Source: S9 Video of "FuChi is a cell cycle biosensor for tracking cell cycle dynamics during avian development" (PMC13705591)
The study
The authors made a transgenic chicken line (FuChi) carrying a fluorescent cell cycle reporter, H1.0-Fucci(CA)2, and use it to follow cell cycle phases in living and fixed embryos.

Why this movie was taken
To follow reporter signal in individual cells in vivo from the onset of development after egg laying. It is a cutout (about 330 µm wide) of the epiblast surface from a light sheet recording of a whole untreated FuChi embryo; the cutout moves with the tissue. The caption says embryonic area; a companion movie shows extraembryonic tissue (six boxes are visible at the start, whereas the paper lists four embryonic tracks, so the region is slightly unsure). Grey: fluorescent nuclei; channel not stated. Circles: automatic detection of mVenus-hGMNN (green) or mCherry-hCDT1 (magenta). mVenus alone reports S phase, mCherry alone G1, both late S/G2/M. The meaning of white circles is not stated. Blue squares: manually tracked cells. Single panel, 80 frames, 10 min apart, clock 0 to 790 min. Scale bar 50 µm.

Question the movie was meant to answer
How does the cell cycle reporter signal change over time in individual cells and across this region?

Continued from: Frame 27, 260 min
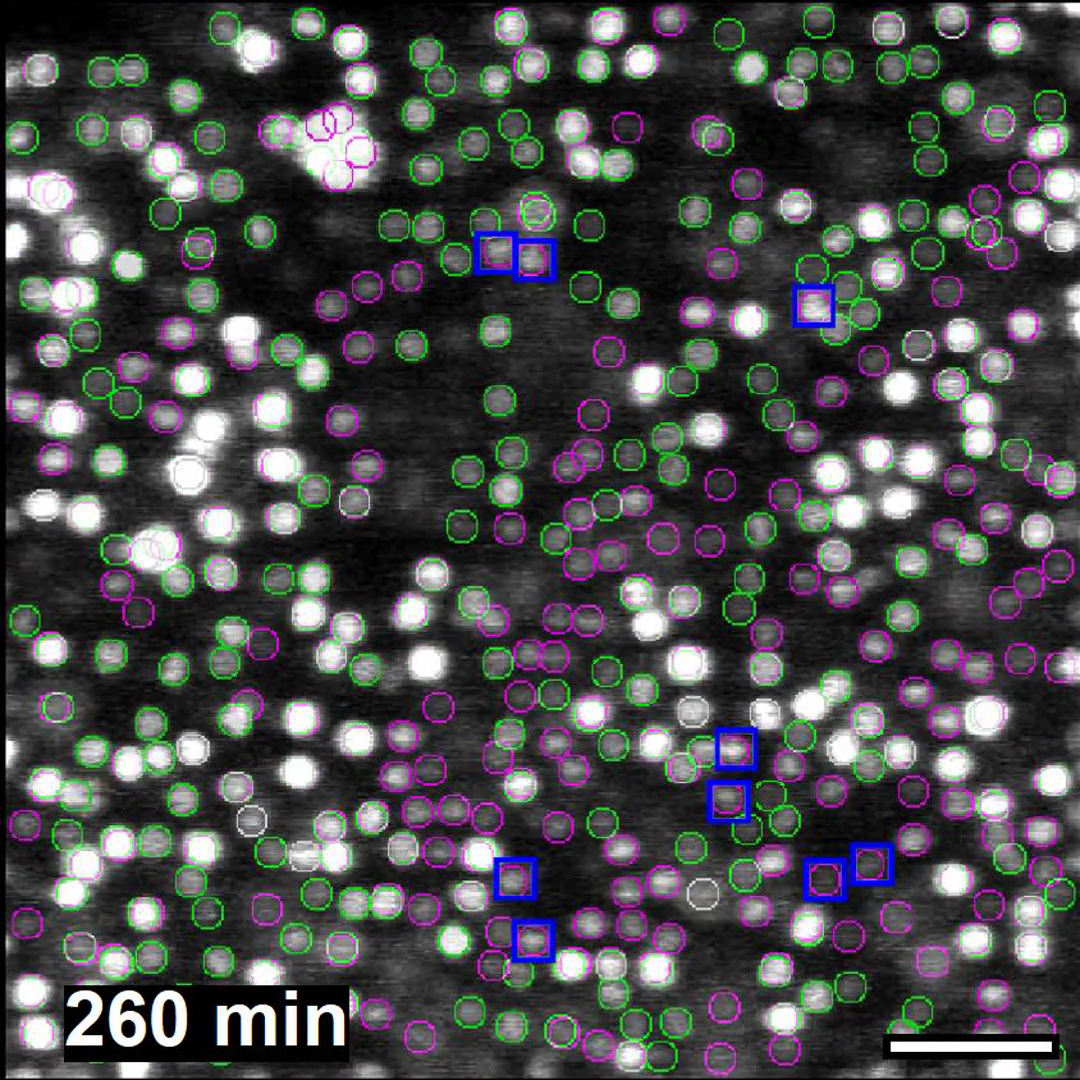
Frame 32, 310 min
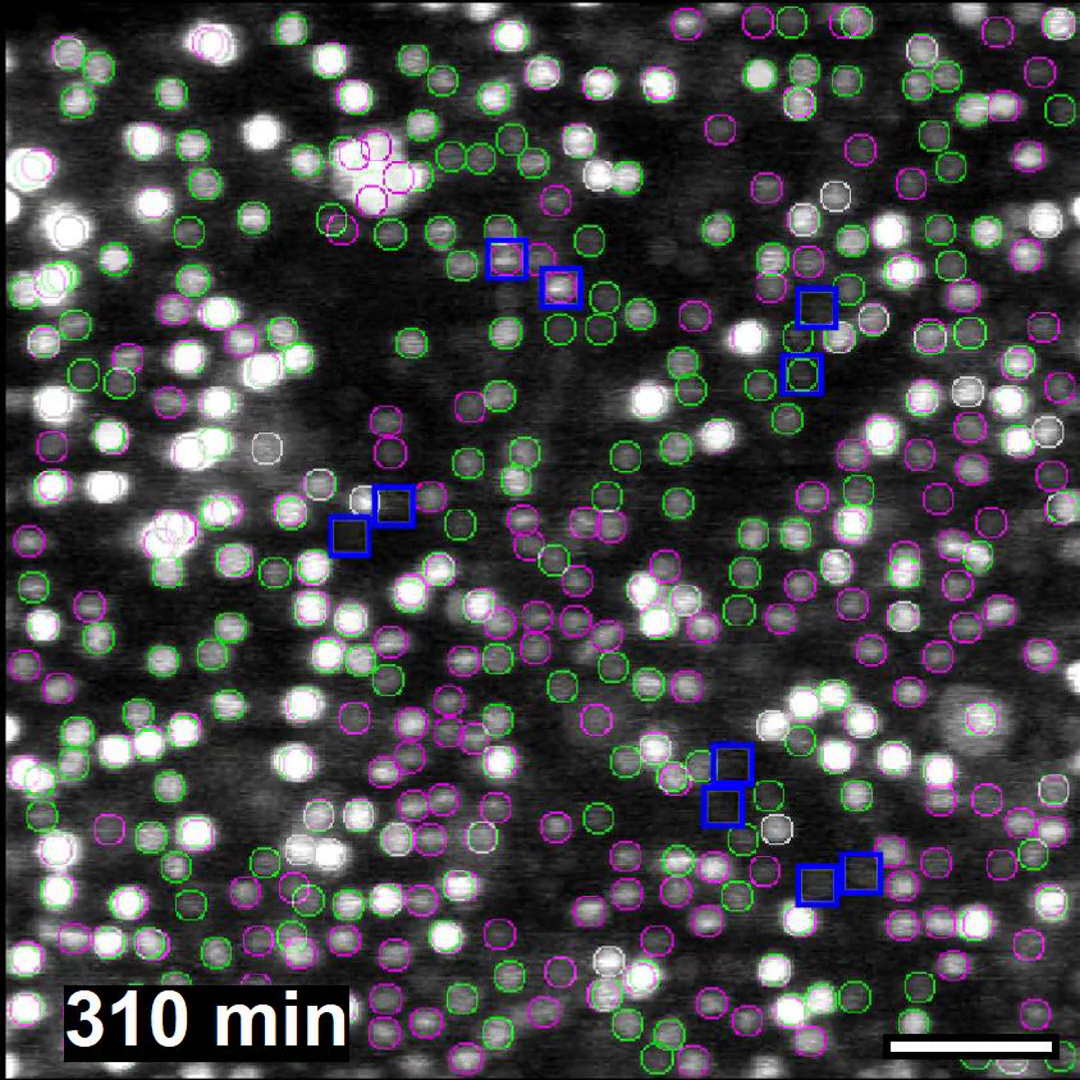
The S-phase switch now reaches nearly every tracked family. One lowest sister loses mCherry-hCDT1 by 280 min, about 100 min after separating, while the other still carries it faintly at 290, so this pair does not switch together. Both lower-right pairs go dark between 260 and 280, and the slower upper-right sister follows by 290, roughly 40 min after the first. Among sisters still tracked at 310, only the youngest pair (upper-left, divided by 230) carries mCherry. Loss ordered largely by birth fits CUL4-DDB1 acting at S entry rather than a shared focus change.

At 310 one upper-right sister, the one that lost mCherry first, carries an mVenus detection, the first in a tracked daughter and the first direct support for that inference. It is faint, so it needs to persist. The dark gap is probably the time geminin takes to accumulate after APC/C-Cdh1 shuts off. The upper-right sister that dimmed last kept mCherry for over two hours, so G1 is longer in some cells than the 80–110 min of the first ones.

Mitosis continues elsewhere: near the right edge, a bright cell with both reporters becomes a broad halo by 310, probably nuclear envelope breakdown.

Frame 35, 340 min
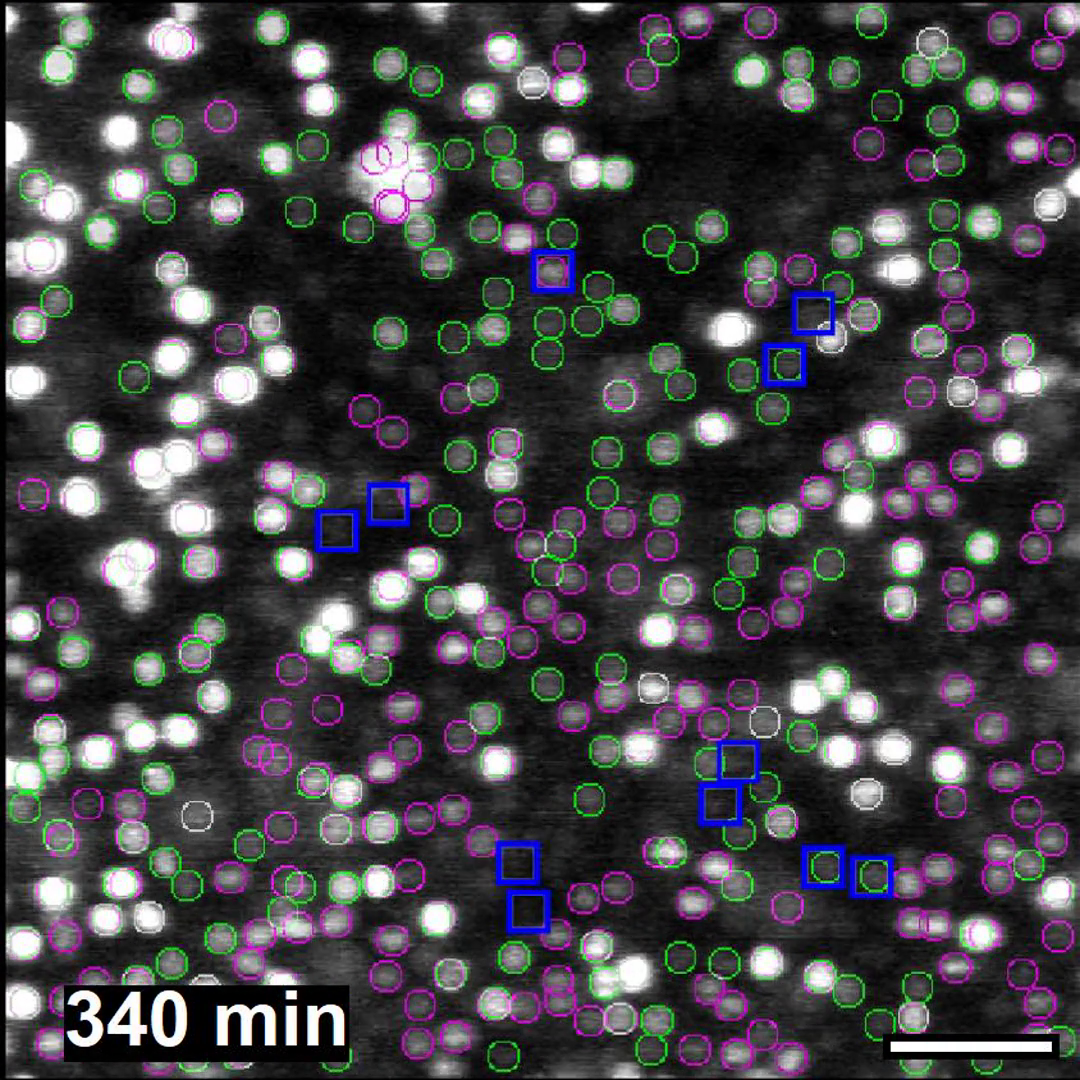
The mVenus-hGMNN accumulation expected in S phase is now established in three tracked daughters. The upper-right sister's mVenus persists throughout, and both sisters in the lower of the two lower-right pairs gain it by 320 min and keep it. In that pair, mVenus follows mCherry loss by roughly 40–60 min, strengthening the case that CUL4-DDB1 clears hCDT1 at S entry while geminin builds up more slowly.

That lag varies. The left sisters lost mCherry earliest, yet remain undetectable about 100 min later, as does the second upper-right sister; slow geminin accumulation or weaker detection could explain this. The youngest pair dims by 330, and only one is still tracked with mCherry at 340, so its sister probably lost hCDT1 about 110 min after dividing.

Division continues: above the left pair, a hazy mitotic-looking cell is replaced by two mCherry-only nuclei about 20 µm apart by 330, which brighten by 340, consistent with daughters rebuilding nuclear reporter in G1.

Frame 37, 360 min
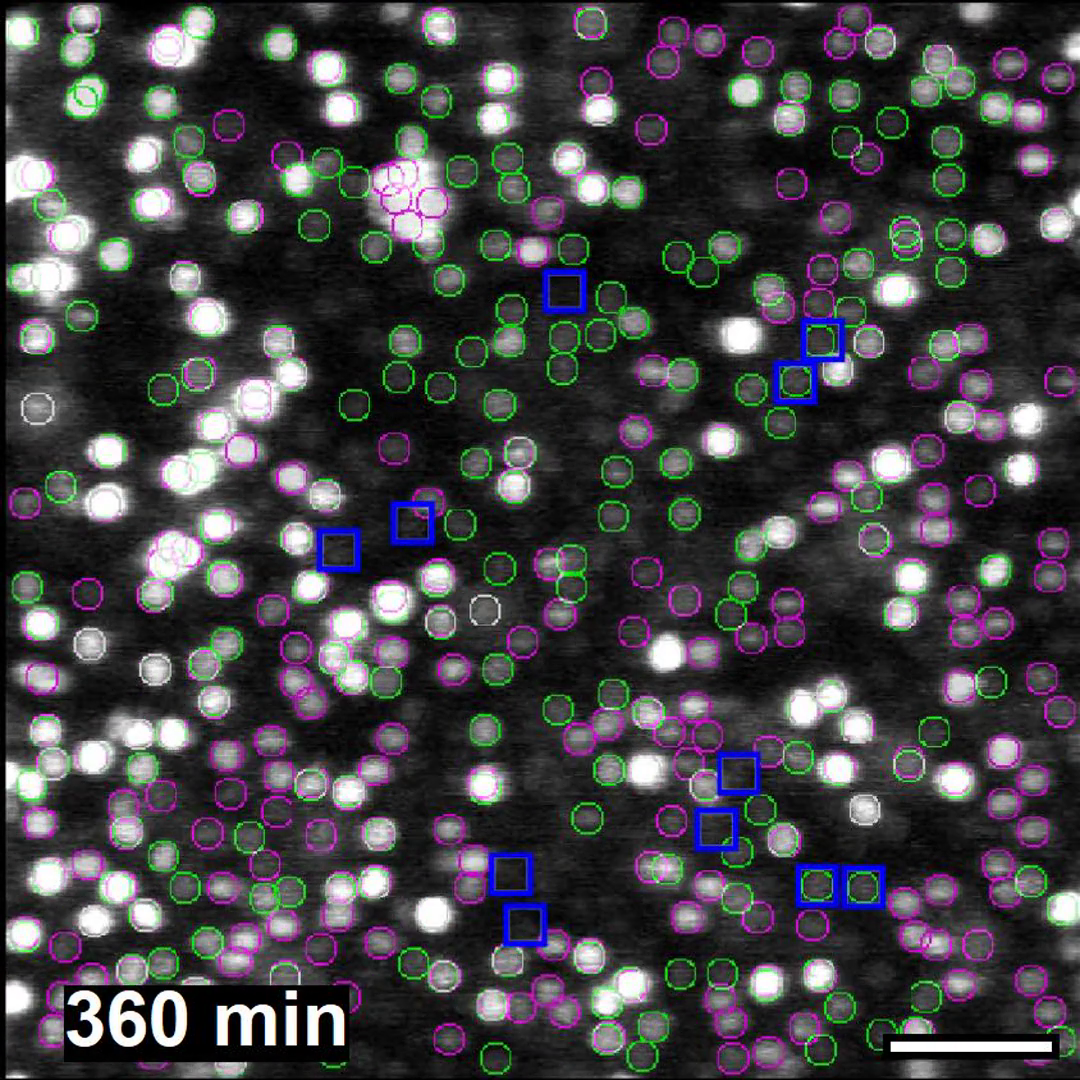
The tracked families have now all left the mCherry state, and one more daughter shows the mVenus-hGMNN build-up expected in S phase. The remaining youngest daughter (upper-left family) still carries faint mCherry at 350 min but nothing detectable by 360, about 130 min after its mother divided. Its sister lost mCherry roughly 20 min earlier. The second upper-right sister gains mVenus by 350 and keeps it at 360, so both sisters of that family now appear to be in S phase, their mVenus onsets separated by about 40 min.

Seven of the eleven daughters still marked remain dark, including the left pair after about 120 min. Geminin accumulation or detection therefore varies widely between families, and darkness alone cannot establish S phase.

Around them, mCherry-only cells thin out in the centre and faint mVenus-only cells appear above the left pair, suggesting wider S entry. Mitosis probably continues: a bright cell at the left edge and another near the upper right both fade into broad haze, though no daughters are resolved yet.

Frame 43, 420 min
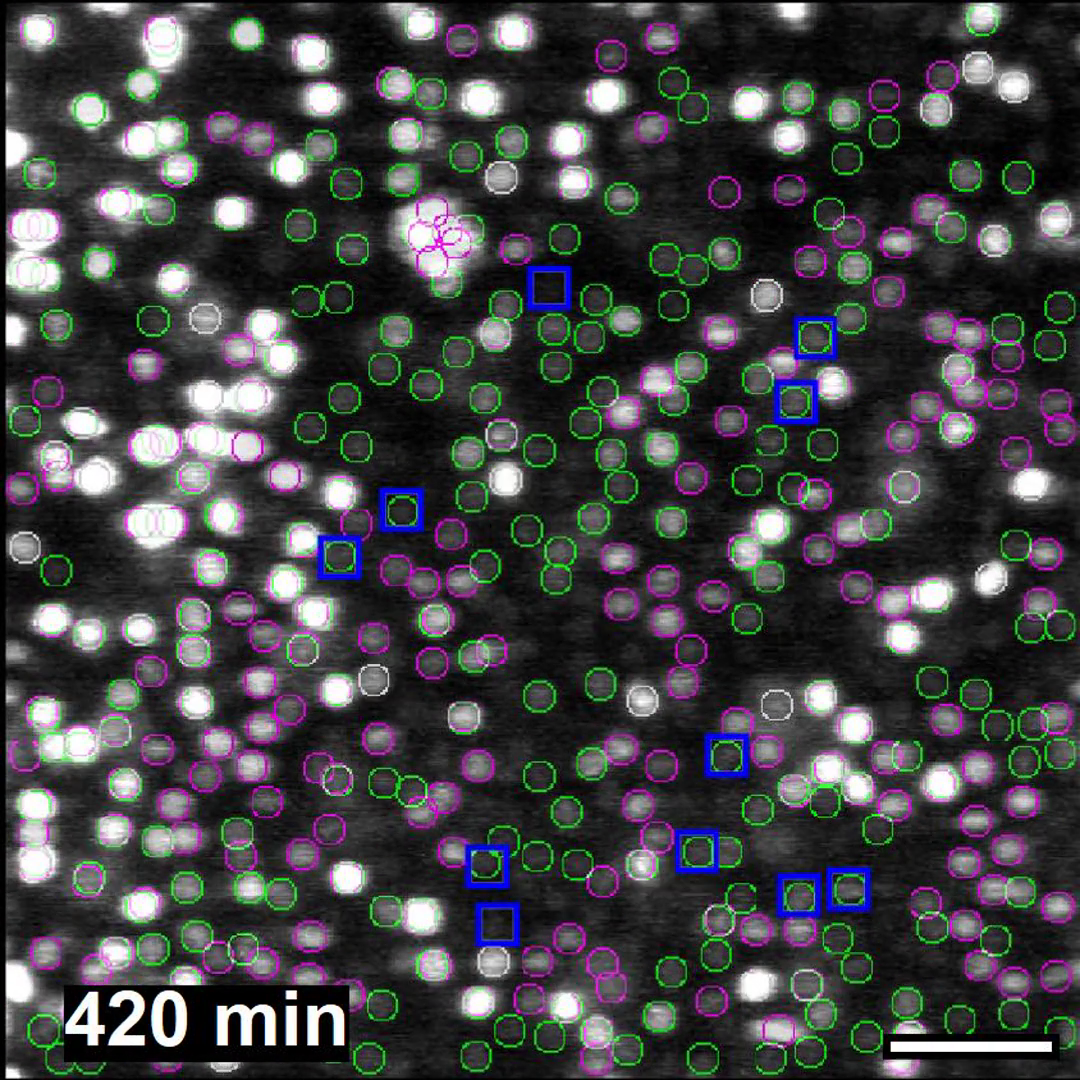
The S-phase reporter switch now reaches most tracked families: mVenus-hGMNN is detected in nine of eleven marked daughters, up from four. The left sisters gain it within about 10 min of each other, at 400–410 min, and keep it at 420, some 160–170 min after losing mCherry-hCDT1. Their long dark gap therefore ended in mVenus rather than mCherry, which supports slow geminin build-up after APC/C-Cdh1 shut-off. The other lower-right pair carries faint mVenus from about 370–380 min, and one of the lowest sisters first shows it at 420. The second lowest sister and the upper-left daughter remain dark.

The centre and right margin now hold more mVenus-only nuclei, probably earlier-dividing cells entering S phase. Division continues on the left: the hazy cell at the left edge became two mCherry-only nuclei about 12 µm apart by 370 min, confirming mitosis, and bright cells near the left pair give way to an mCherry-only cluster. Many other cells on that side, which faces the blastoderm rim, stay bright with both reporters. They may simply divide later, or they may be slow or non-cycling cells; the frames so far cannot say.

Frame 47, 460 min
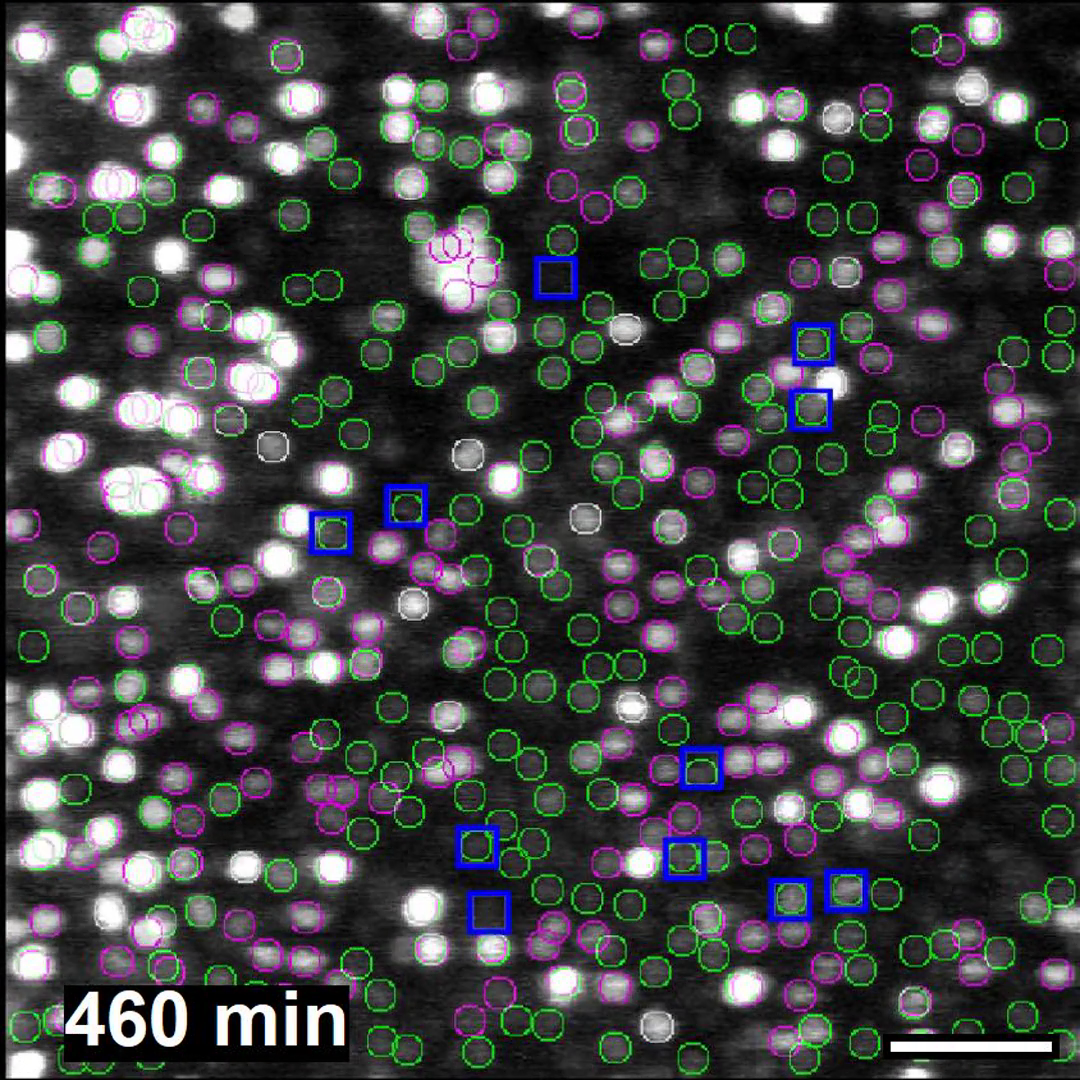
Most tracked daughters are now progressing through S phase while cells on the left are still entering mitosis. The nine mVenus-hGMNN daughters have not regained mCherry, so none has reached the late-S/G2 state. The first upper-right sister has now carried mVenus for about 150 min, and the lower of the lower-right pairs for about 140 min; that pair brightens slightly, as expected while APC/C-Cdh1 stays off. One lowest sister loses its detection at 430 and regains it at 440, so its geminin is probably near threshold. Its sister shows mVenus only once, at 450, and is undetected at 460, some 120–160 min after losing mCherry. The upper-left daughter is still dark after about 100 min.

Near the left edge, two adjacent bright cells carrying both reporters fade together between 450 and 460 min while a third neighbour stays bright. A cell just below the left sisters fades at 450. All three probably reflect nuclear envelope breakdown, though no daughters are resolved. Farther left, a bright cell becomes haze, and two mCherry-only nuclei about 24 µm apart, probably its daughters, appear by 450.

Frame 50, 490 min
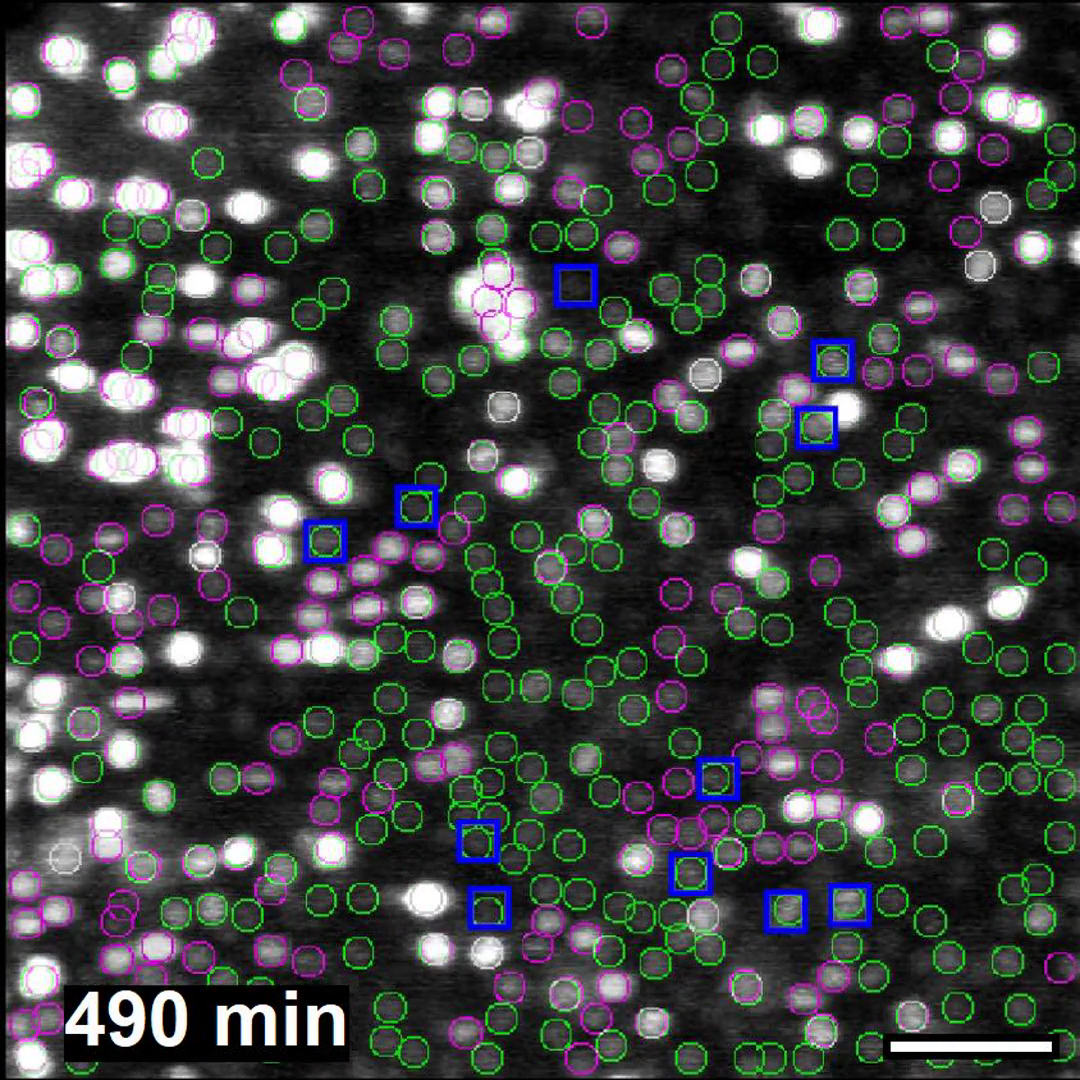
Cells from early and late divisions are now in opposite halves of the cycle: nearly all tracked daughters build mVenus-hGMNN while neighbours are still dividing. The second lowest sister, which flickered at 450, carries mVenus at 480 and 490 min, about 140–180 min after losing mCherry-hCDT1, so ten of eleven marked daughters now have mVenus. Only the upper-left daughter stays dark, after about 130 min. None regains mCherry, so none has reached late S/G2.

Daughters now support the earlier suspected mitoses. Below the left sisters, two mCherry-only nuclei about 13 µm apart are present by 480 and persist. Near the left edge, the two faded cells give way to four mCherry-only nuclei, probably two sister pairs, and their bright neighbour now dims too. Above the lower-right tracked cells, a bright cell becomes haze at 480 and a close mCherry-only pair occupies its place at 490, consistent with mitosis completed quickly. In the centre, mCherry-only nuclei fade, probably as more cells enter S phase.

